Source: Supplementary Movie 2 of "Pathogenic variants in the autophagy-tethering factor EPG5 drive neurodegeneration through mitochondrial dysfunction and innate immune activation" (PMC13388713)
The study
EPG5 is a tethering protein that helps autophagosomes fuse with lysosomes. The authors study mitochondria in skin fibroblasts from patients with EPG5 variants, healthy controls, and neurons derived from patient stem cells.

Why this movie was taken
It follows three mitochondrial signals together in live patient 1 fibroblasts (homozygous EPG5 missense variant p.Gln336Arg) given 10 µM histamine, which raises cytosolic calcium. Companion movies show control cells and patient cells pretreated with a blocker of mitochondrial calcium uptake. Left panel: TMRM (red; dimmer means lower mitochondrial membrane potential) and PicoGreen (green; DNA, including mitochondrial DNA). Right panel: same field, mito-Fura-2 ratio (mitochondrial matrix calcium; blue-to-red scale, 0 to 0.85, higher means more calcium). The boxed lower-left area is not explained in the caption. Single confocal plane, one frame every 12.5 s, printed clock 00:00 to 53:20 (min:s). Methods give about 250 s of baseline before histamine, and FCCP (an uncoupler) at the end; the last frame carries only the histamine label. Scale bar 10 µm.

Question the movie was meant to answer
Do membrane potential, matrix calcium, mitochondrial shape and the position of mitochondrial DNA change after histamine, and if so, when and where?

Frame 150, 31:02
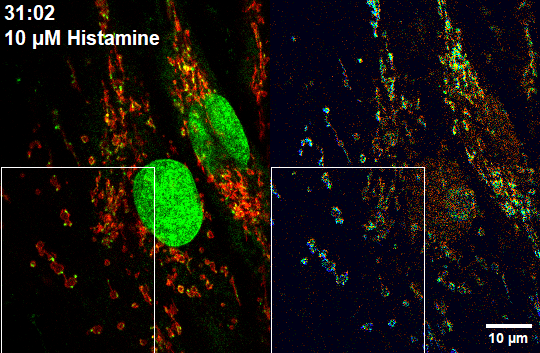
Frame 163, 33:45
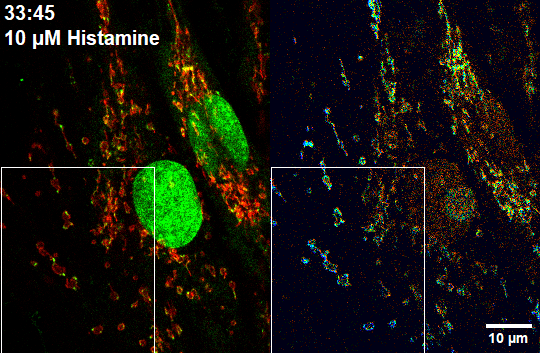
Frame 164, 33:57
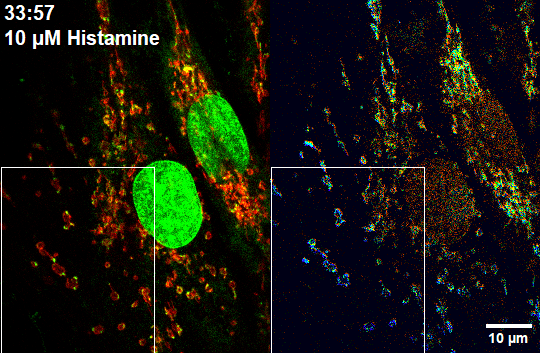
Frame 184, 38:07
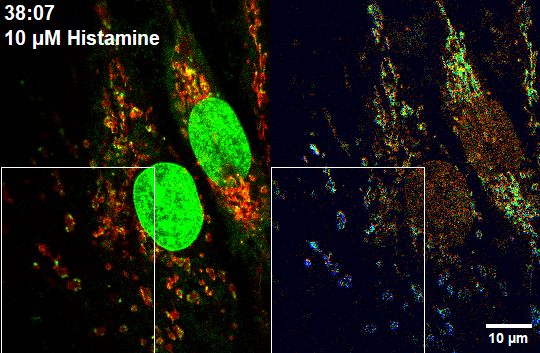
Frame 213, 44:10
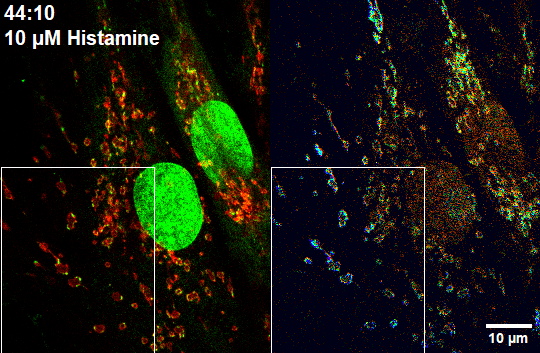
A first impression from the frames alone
Bodies of one former tubule look tethered but hold different potentials. Seen: the beaded tubule becomes a row of bodies. A fine TMRM thread joins the far body to its neighbour at 31:02, and another links the first two bodies from about 35:00 to the end, with dimming in between. At about 46:15-46:27 only the far body falls to about a third of its TMRM and stays low, while the others stay brighter and mito-Fura-2 remains in all. Inference: the far body was electrically separate by then, although the row still looked like one stalled division. The far link may have been cut earlier, or a narrow outer-membrane tether may have outlasted inner-membrane separation. Links lasting for many minutes are slow compared with ordinary fission.

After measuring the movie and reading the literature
Swollen mitochondrion loses charge after separating from neighbours
In one row of swollen mitochondria in a patient cell, the end body that lost its electrical charge had shown a visible gap from its neighbour for about ten minutes beforehand, so it was probably already separate and not still tethered.

If pieces of a breaking mitochondrion stay electrically joined, they should share a membrane potential. The first reader saw a row of bodies that looked like one stalled division, in which only the far one lost potential. Were they still joined? The decisive tests, matrix photoactivation and separate membrane labels, cannot be run on this movie, so complete scission stays unproved.

This concerns one row in one cell. Far body C lost potential: mean TMRM fell from 55 to about 13, more slowly than stated, at about 73% at 46:15-46:27 and a third near 48:00. B lost about a quarter and A about a tenth at the same time; free neighbour S did not. C kept its mito-Fura-2 pixels (82, then 77 per frame), which argues against focus loss, although its PicoGreen fell by about a third.

The join was not persistent. C was connected until frame 54, was parting by 56-58, and had a gap from frame 60 to 118. The thread at 31:02 is genuine, in 12 of 12 frames in two measures (frames 141-152), and then broke. A weak re-bridging followed at frames 162-171, which counts against one clean cut at 31:40. From frame 172 to 221, 50 frames or about 10 min, no path passed the thresholds in either measure, nor in 36 of 36 frames after. The gap, about 0.5 um, is near the resolution limit, and its residual signal (8-12) exceeds that of distant pairs (2-4), so a fine unstained tether is not excluded. The visible A-B link passed the same red/green threshold in 138 of 138 frames, so the measure detects links.

The reader's refuting condition, a gap in both dyes well before 46:15, is therefore met. Its inference that C was already electrically separate is supported; a long-lasting tether is not needed, and is untested.

At 27:17 B and its beads dimmed alone for one frame while linked A did not. Free S and separated C show similar single-frame dips, so flickers are ordinary here, and touching bodies explain it.

The paper reports depolarisation, swelling and fragmentation and shows this tubule in Fig. 3g, but only to 36:11; Fig. 5 and Supplementary Fig. 3 give population data. Contiguous mitochondria with unequal potential are known (PMC3981180), as are tubules that disconnect. Red-dye light damage can bead fibroblast mitochondria; neither it nor histamine is tested as cause here. Single-body losses were also flagged in the Ru360 movie (11 of 178 tracks, some doubtful), so dependence on calcium uptake is not shown. Verdict: most likely ordinary fission, with repeated brief contact, then independent failure of one body.

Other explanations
(a) An outer-membrane or unstained tether outlasting inner-membrane separation at B-C. For: bodies stay aligned, re-bridging recurs, residual signal 8-12 in the gap. Against: gap in TMRM, PicoGreen and mito-Fura-2 for the last 10 min; alignment on a shared track is enough. Not testable without a membrane label. About 12%.
(b) Continuous matrix between B and C with unequal potentials. Against: 0 of 36 frames show a path in either measure during or after the loss. About 3%.
(c) Focus loss or bleaching. For: PicoGreen in C falls by about a third; frames 244-253 dip globally. Against: Fura pixels steady, S and A bright, nuclear sharpness steady at the onset. About 5%.
(d) Light damage from red-dye imaging as the cause of beading and loss: a competing cause compatible with the main explanation, untested. The control movie used other intervals and gain, so it does not exclude it.
(e) A-B at 27:17: two touching bodies, one flickering (most likely), or one membrane with a sealed neck; contact and continuity look the same here.

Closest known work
Nearest opened: PMC3981180 (passages): potential drops can stay within single mitochondria or spread between contiguous ones, and juxtaposed mitochondria can differ in potential until a fusion pore opens. Same: touching bodies with unequal potential. Differs: flashes lasting seconds in HeLa and other cells, not a lasting loss in a swollen fibroblast body. 
PMC10998583 (passages): tubules protrude and disconnect; 18.95% of tubulations lack matrix. Same: a thin transient thread. Differs: no potential test in the passages read. 
PMC5472732 (passages): inner compartment constricts before division, in neurons. 
PMC11853634 (passages): fibroblast pearl-necklace from red-dye illumination, including TMRM. 
PMC13627768 (review passages): imaged continuity does not prove that both membranes are continuous. 
Search entries only, not opened: PMC6856616, PMC8278022 and PMC3228761, the last two on transient depolarisation of individual mitochondria. PMC2234339 (Twig 2008, unequal daughters after fission) is recalled, could not be opened.
Left as new: only this particular example in an EPG5 patient cell, n = 1.

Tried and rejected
TMRM co-fluctuation as a coupling test: near zero for linked A-B in frames 120-155 (0.01), and high for unlinked B-C in 156-221 (0.68), so it tracks shared brightness and not linkage. Calcium trigger in C: none found, too noisy to exclude. Single-body losses across movies: not comparable. Late A versus B difference: confounded by a global dip and by shape. My first claim of a 14-min gap: withdrawn after three-dye scoring showed re-bridging at frames 162-171; now about 10 min. My first A-B range of 36-80: late values reach 20. Frame-132 dip as proof of closed A-B neck: single-frame dips also occur in S (221, 0.55; 251, 0.35) and C (228, 239), so they are ordinary here.

